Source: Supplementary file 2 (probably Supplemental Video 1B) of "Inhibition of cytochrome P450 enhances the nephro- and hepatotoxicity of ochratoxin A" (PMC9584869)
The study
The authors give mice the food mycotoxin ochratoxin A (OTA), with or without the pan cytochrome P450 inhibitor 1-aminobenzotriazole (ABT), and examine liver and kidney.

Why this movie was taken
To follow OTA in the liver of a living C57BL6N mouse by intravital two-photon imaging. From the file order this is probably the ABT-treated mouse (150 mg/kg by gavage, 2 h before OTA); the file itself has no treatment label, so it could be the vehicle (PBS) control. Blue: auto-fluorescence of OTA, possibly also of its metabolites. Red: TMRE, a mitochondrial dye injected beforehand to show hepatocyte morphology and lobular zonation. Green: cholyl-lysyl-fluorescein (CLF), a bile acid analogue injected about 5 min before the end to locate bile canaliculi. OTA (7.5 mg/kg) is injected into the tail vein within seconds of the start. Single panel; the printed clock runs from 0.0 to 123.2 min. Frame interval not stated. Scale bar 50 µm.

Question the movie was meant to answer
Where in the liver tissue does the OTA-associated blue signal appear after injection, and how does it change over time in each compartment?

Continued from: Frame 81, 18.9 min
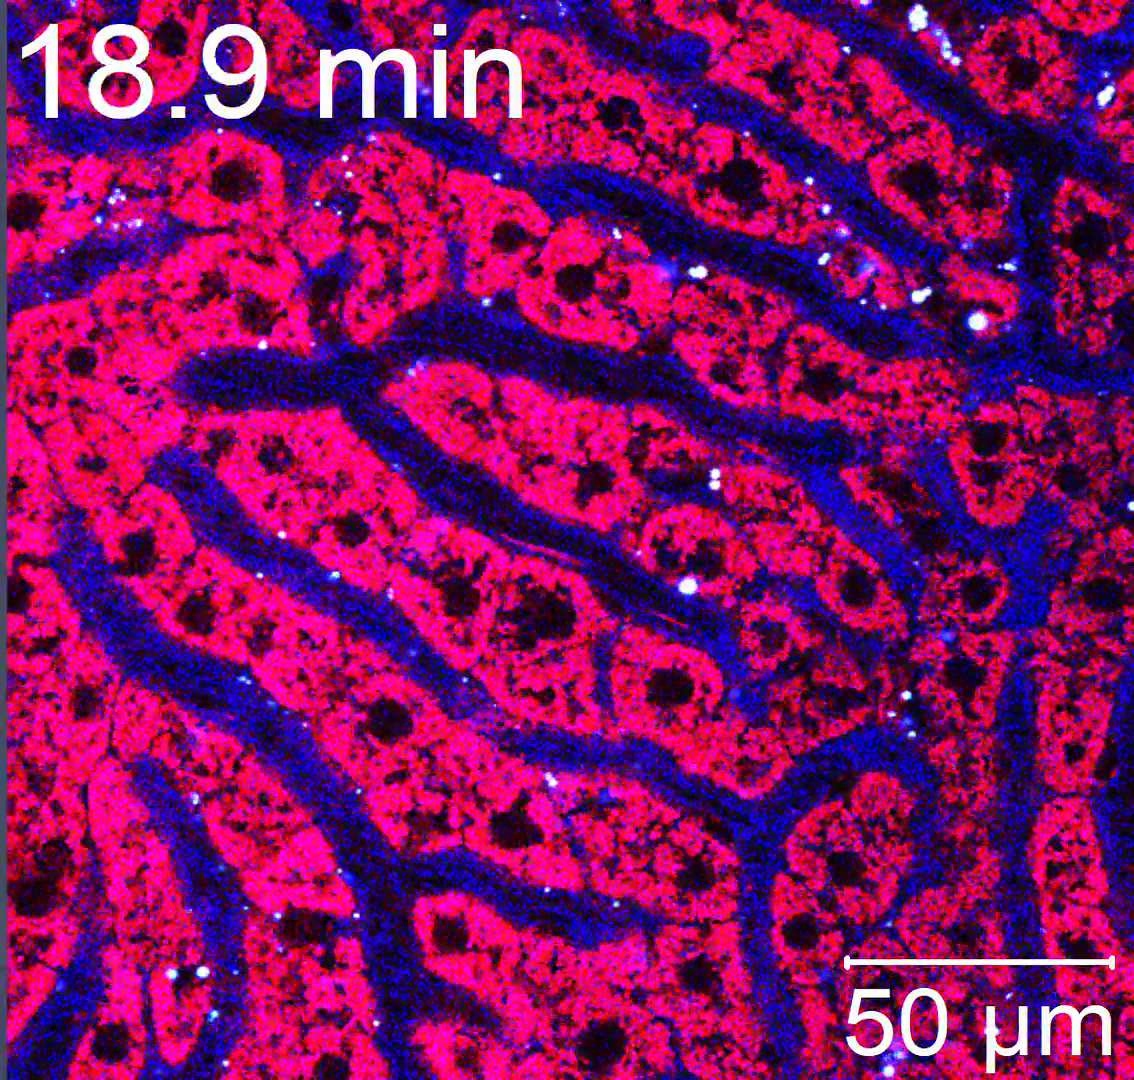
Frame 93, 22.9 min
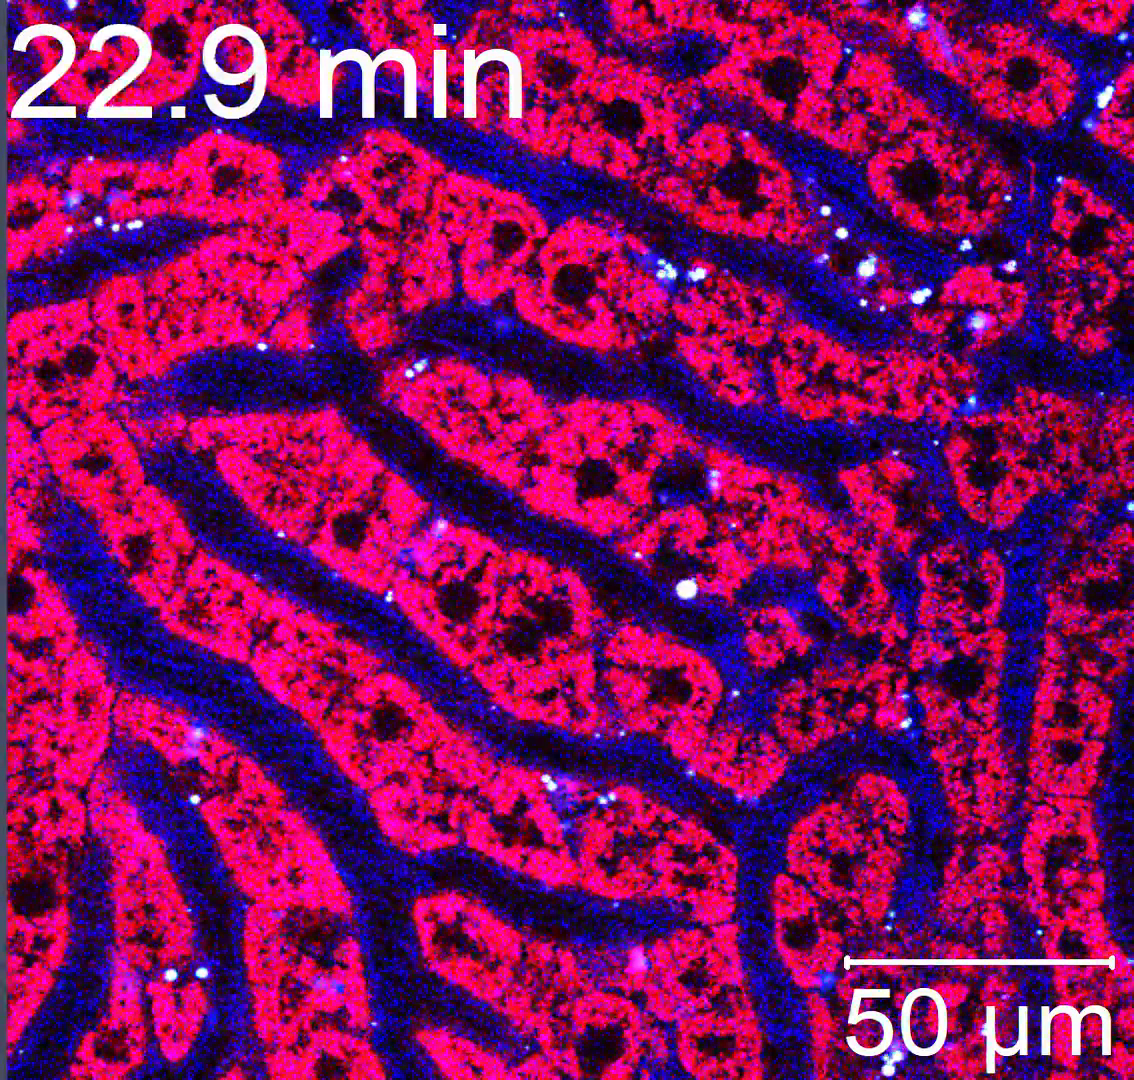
OTA remains mainly in the circulating plasma at 22.9 min, and the hepatocytes keep their small gain without adding clearly to it in these four minutes. The tissue holds almost the same plane until about 21.5 min, then shifts through 22.9 min: several sinusoids open wider, some hepatocyte nuclei shrink or vanish, and others appear. The TMRE-bright hepatocytes end slightly less OTA-tinted than at 18.9 min, with TMRE slightly lower too, so depth explains that step; the cytoplasm is still above its native level. A plateau in which uptake is balanced by efflux is likely.

The sinusoids look somewhat darker at 22.9 min, mostly along their centres, while OTA persists near their walls. Sinusoids cut at their edges looked more evenly OTA-filled at 18.9 min, so a deeper cut through the red-cell stream probably explains much of this, although a small plasma decline cannot be ruled out. The seams between hepatocytes stay dark, giving no sign of OTA concentrating in bile, and TMRE stays strong, so mitochondria show no general depolarisation.

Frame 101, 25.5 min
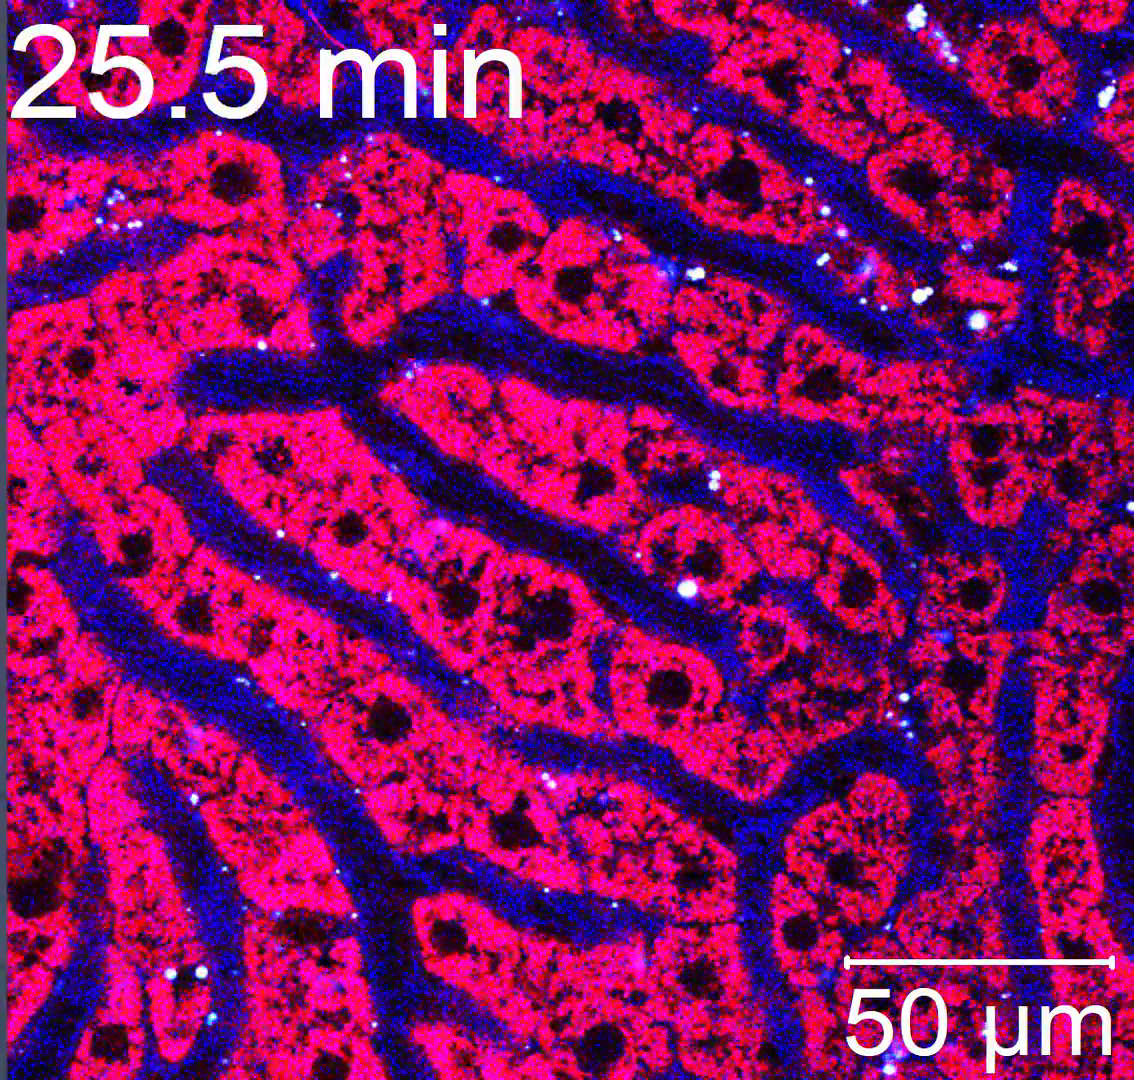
OTA is still held mainly in the flowing plasma at 25.5 min, while the hepatocytes sit near the highest OTA-channel level they have reached, about a tenth above native, with nothing visibly concentrated in bile. The plane keeps shifting gradually: a side branch comes into view between TMRE-dimmer plates from about 23.9 min, other sinusoids narrow, and several hepatocyte nuclei appear or sharpen. Some lumens that were dark at 22.9 min now look more evenly OTA-filled, so that darkening owed much to depth within the red-cell stream, although plasma over the last several minutes averages slightly below its level at 9–17 min. An OTA-rich patch that appears in one sinusoid at 25.2 min and is gone by 25.5 min is probably a plasma gap between passing red cells.

A few short gaps between hepatocytes carry OTA, but no more strongly than plasma; they are probably sinusoidal side recesses rather than filling canaliculi, though CLF is not there to decide. Other seams stay dark. The rise in the TMRE-bright hepatocytes took some 15 to 25 minutes with almost unchanged TMRE, which supports slow uptake; a change in native NAD(P)H remains an alternative. TMRE stays strong, giving no sign of general mitochondrial depolarisation.

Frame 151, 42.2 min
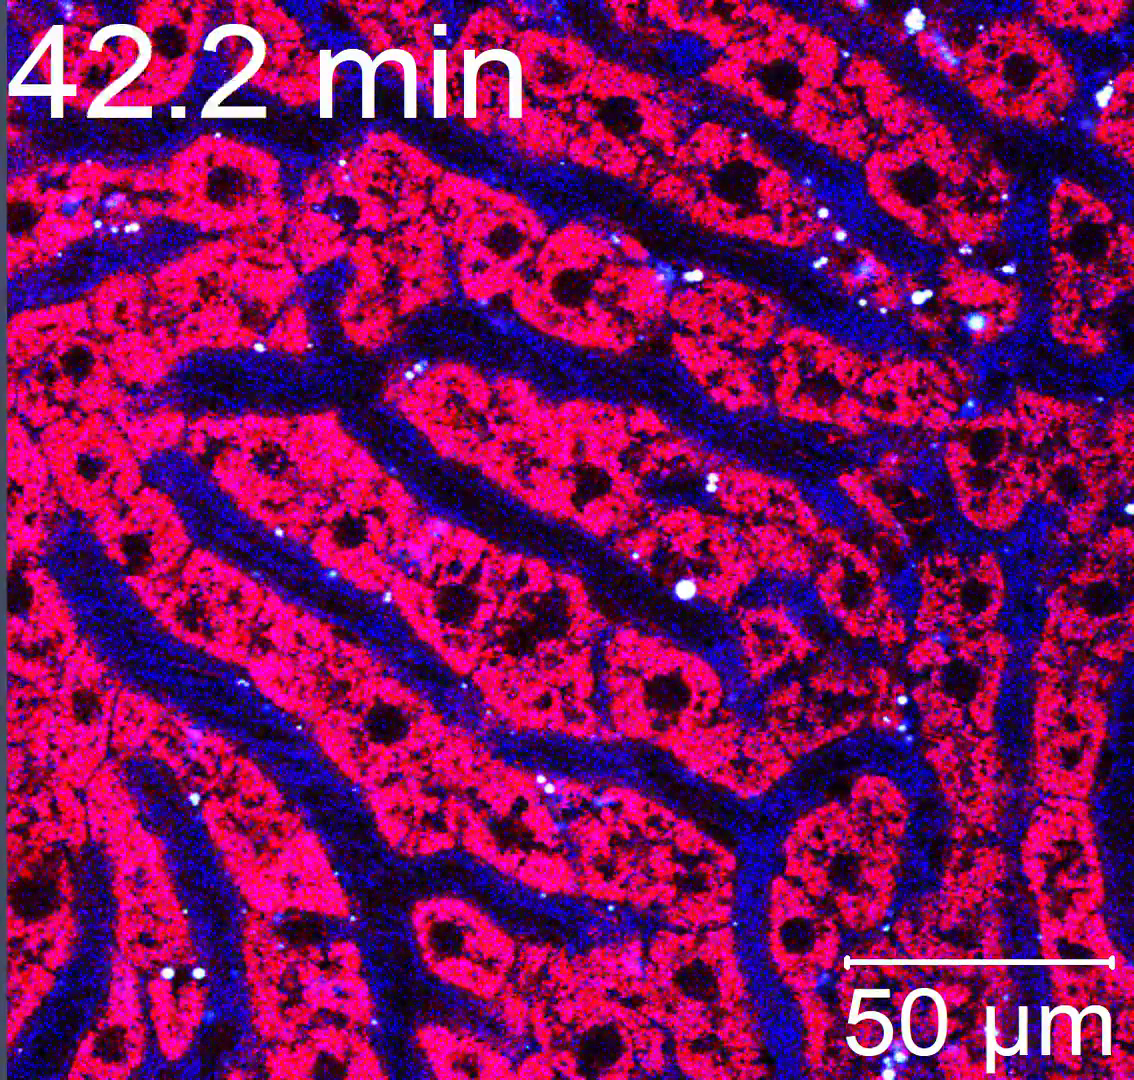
OTA is still carried mainly in the plasma at 42.2 min, but its level there is slipping, and the hepatocytes have stopped gaining. This is the best test so far: the same nuclei, sinusoids and bright puncta stay recognisable for nearly 17 minutes, with only small shifts. In this steadier plane the plasma signal over the interval averages roughly a tenth below its early plateau, and the cytoplasm of the TMRE-bright hepatocytes declines slightly from its level at 25 min. OTA is probably leaving plasma slowly into other organs and urine, and as supply and uptake fall, the hepatocytes lose a little too. In the dimmer plates TMRE has risen while the bright plates keep theirs, so the zonal difference is narrowing; the dye is probably still reaching downstream cells.

At 39.5 min a dim TMRE-positive body sits in one sinusoid, and the lumen beside it is evenly OTA-filled. By 42.2 min the body is gone and the dark red-cell stream is back. It was probably a leukocyte, slower than red cells, with a red-cell-poor plasma gap ahead of it; if so, blood there flows away from the TMRE-bright plates, as the first arrival of OTA suggested. Seams show no OTA concentration, and TMRE retention argues against widespread depolarisation.

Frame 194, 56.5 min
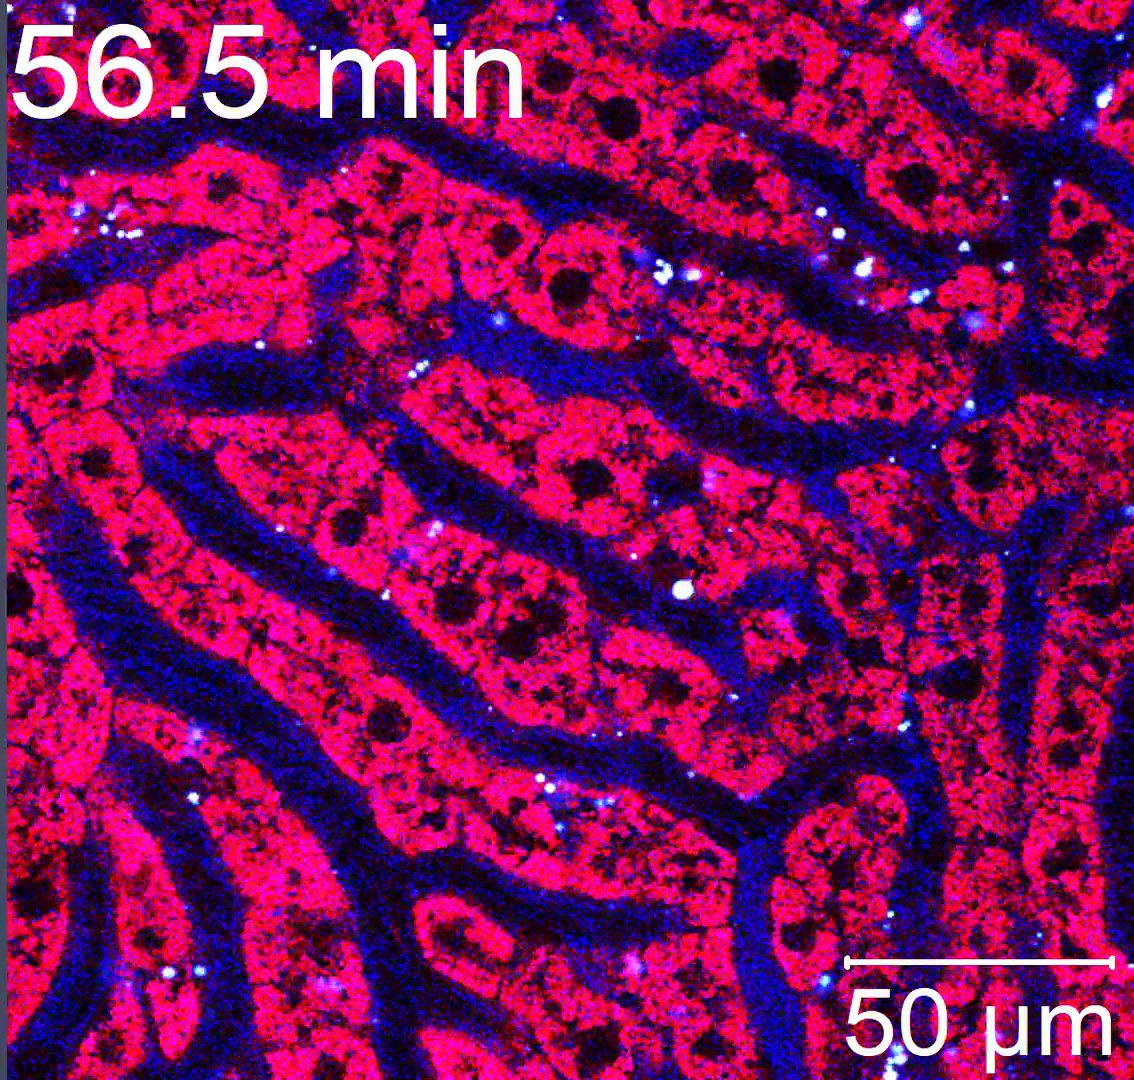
OTA remains mainly in circulating plasma almost an hour after injection, but the hepatocytes are losing the small amount they had gained. The same cells stay recognisable to 54.2 min, and in this steady plane their OTA-channel signal falls gradually to about half of its earlier gain, while TMRE hardly changes. Efflux or metabolism now probably exceeds uptake, helped by a plasma level close to a fifth below the early plateau; return of native fluorescence toward baseline would look similar. By 56.5 min the plane has shifted, changing nuclear profiles and narrowing a sinusoidal junction, so the extra dimming in that last frame is depth.

Small, grainy TMRE-positive bodies sit in several sinusoids at 49.5–54.2 min and change position between frames, so they are probably leukocytes passing or pausing rather than staying attached. At 56.5 min, one sinusoid is evenly OTA-filled beside hazy TMRE-positive material, on the side away from the bright plates. This again fits a red-cell-poor plasma gap ahead of a slow leukocyte, though a shallower cut is possible.

A thin OTA-positive gap opening from a sinusoid is no brighter than plasma, so it is probably a side recess; other seams stay dark. Hepatocytes retain strong TMRE, so widespread depolarisation remains unlikely.

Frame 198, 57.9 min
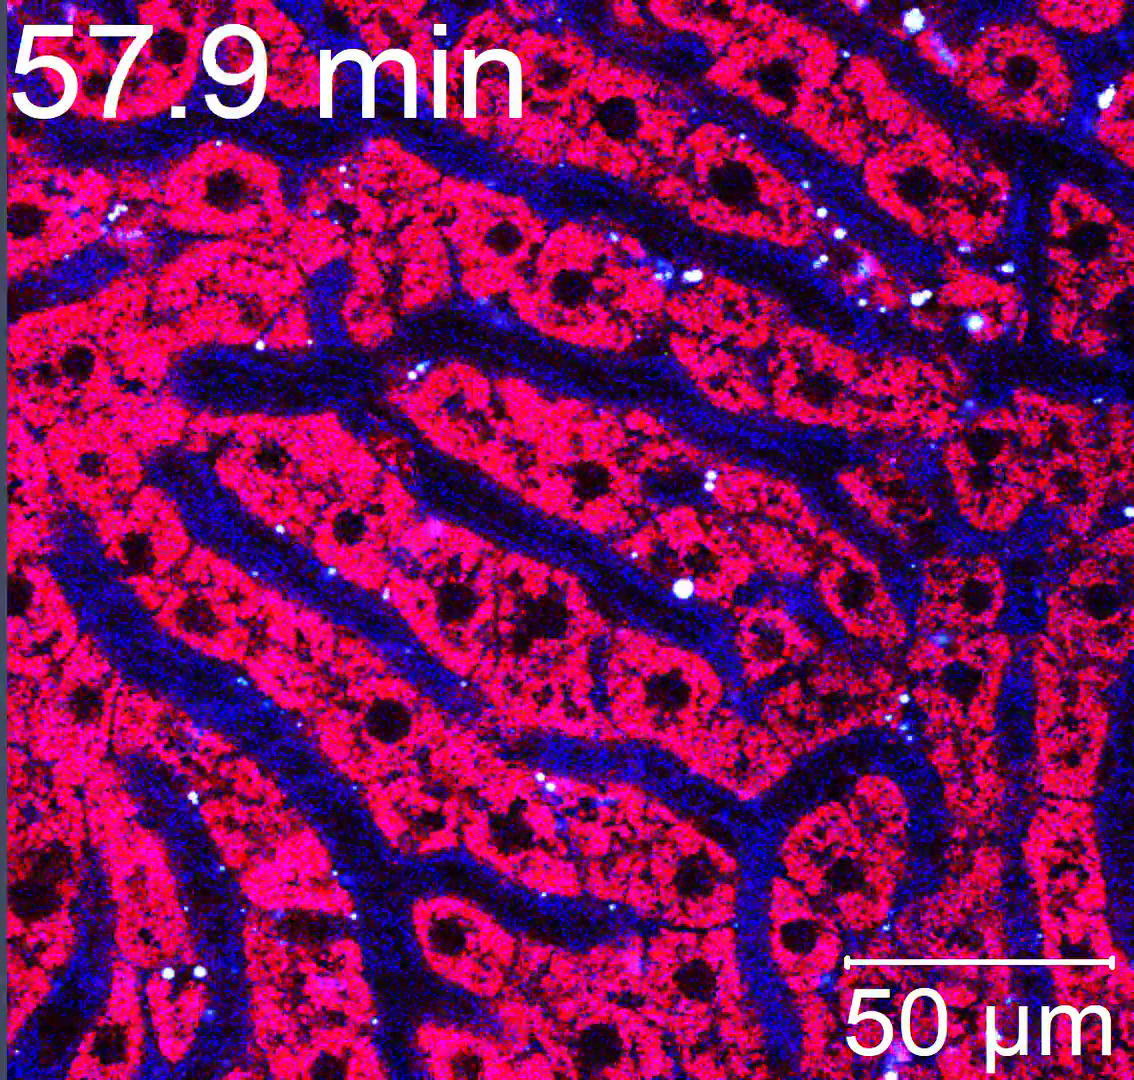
OTA stays in circulating plasma over these 1.4 minutes, with no secure gain in hepatocytes. The informative event is in the sinusoid that was evenly OTA-filled at 56.5 min. By 57.2 min its dark red-cell stream has returned and the hazy TMRE-positive material at its junction has largely cleared. This happens before most of the plane shift, favouring a passing leukocyte and its plasma gap over OTA loss, though depth may contribute. A small grainy TMRE-positive patch just below the junction persists to 57.9 min; it could be a paused leukocyte, a Kupffer cell or a grazed hepatocyte edge.

Between 57.2 and 57.9 min the tissue drifts in depth: nuclei appear or enlarge across many hepatocytes, and one sinusoid seems to break where hepatocyte cytoplasm now fills the section. The plane has probably left that lumen, rather than the vessel closing. Recognisable seams show no OTA concentration, and strong TMRE argues against widespread mitochondrial depolarisation.

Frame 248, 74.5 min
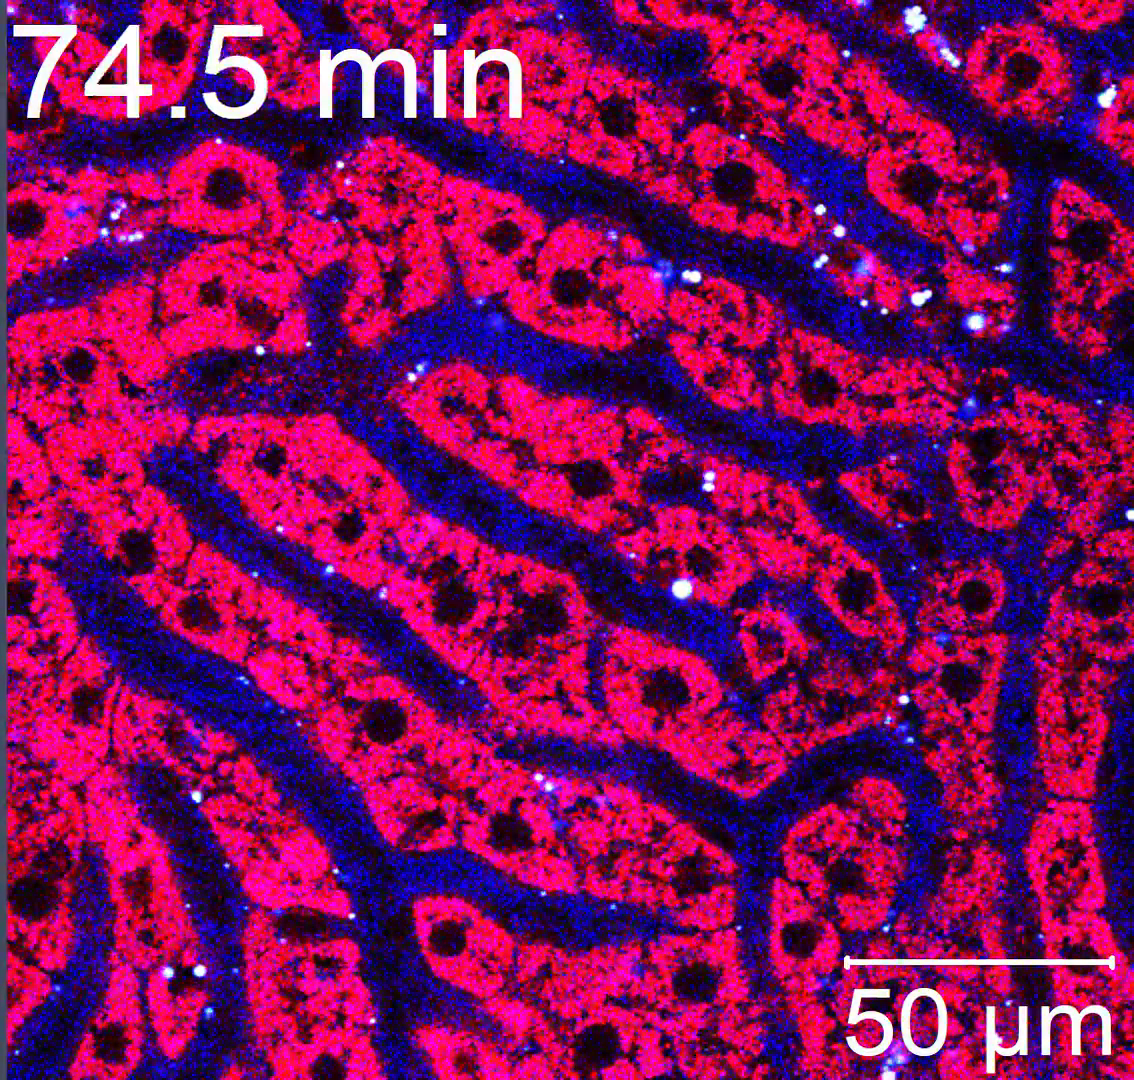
A TMRE-positive cell crawls back and forth inside one sinusoid while OTA stays in the plasma around it. The grainy body just below the junction, about 7 µm across, moves along the branch in small steps, roughly 15 µm by 60.5 min at about 5 µm/min. It then turns and travels back past its starting point toward the junction, about 24 µm by 64.5 min, at a similar pace. Flowing blood would carry a loose cell one way within a scan, so this cell is gripping the wall: a leukocyte, not a hepatocyte edge or a fixed Kupffer cell. The speed and reversal fit a patrolling lymphocyte or monocyte; in other livers NKT cells crawl in sinusoids at about 10 µm/min regardless of flow (PMC4438604), but nothing here identifies the type.

From 68.9 min, similar material occupies the limb nearer the TMRE-bright plates and then spreads along it. One neighbouring branch becomes evenly OTA-filled by 71.9 min and another by 74.5 min. One or more slow leukocytes, perhaps including the crawler, are probably holding back red cells and leaving plasma-rich lumens; imaging depth may contribute. Plasma gaps appear on either side of these bodies, so a gap alone does not give the direction of flow.

The hepatocytes show no progressive OTA gain, seams between them remain dark, and strong TMRE argues against widespread mitochondrial depolarisation.

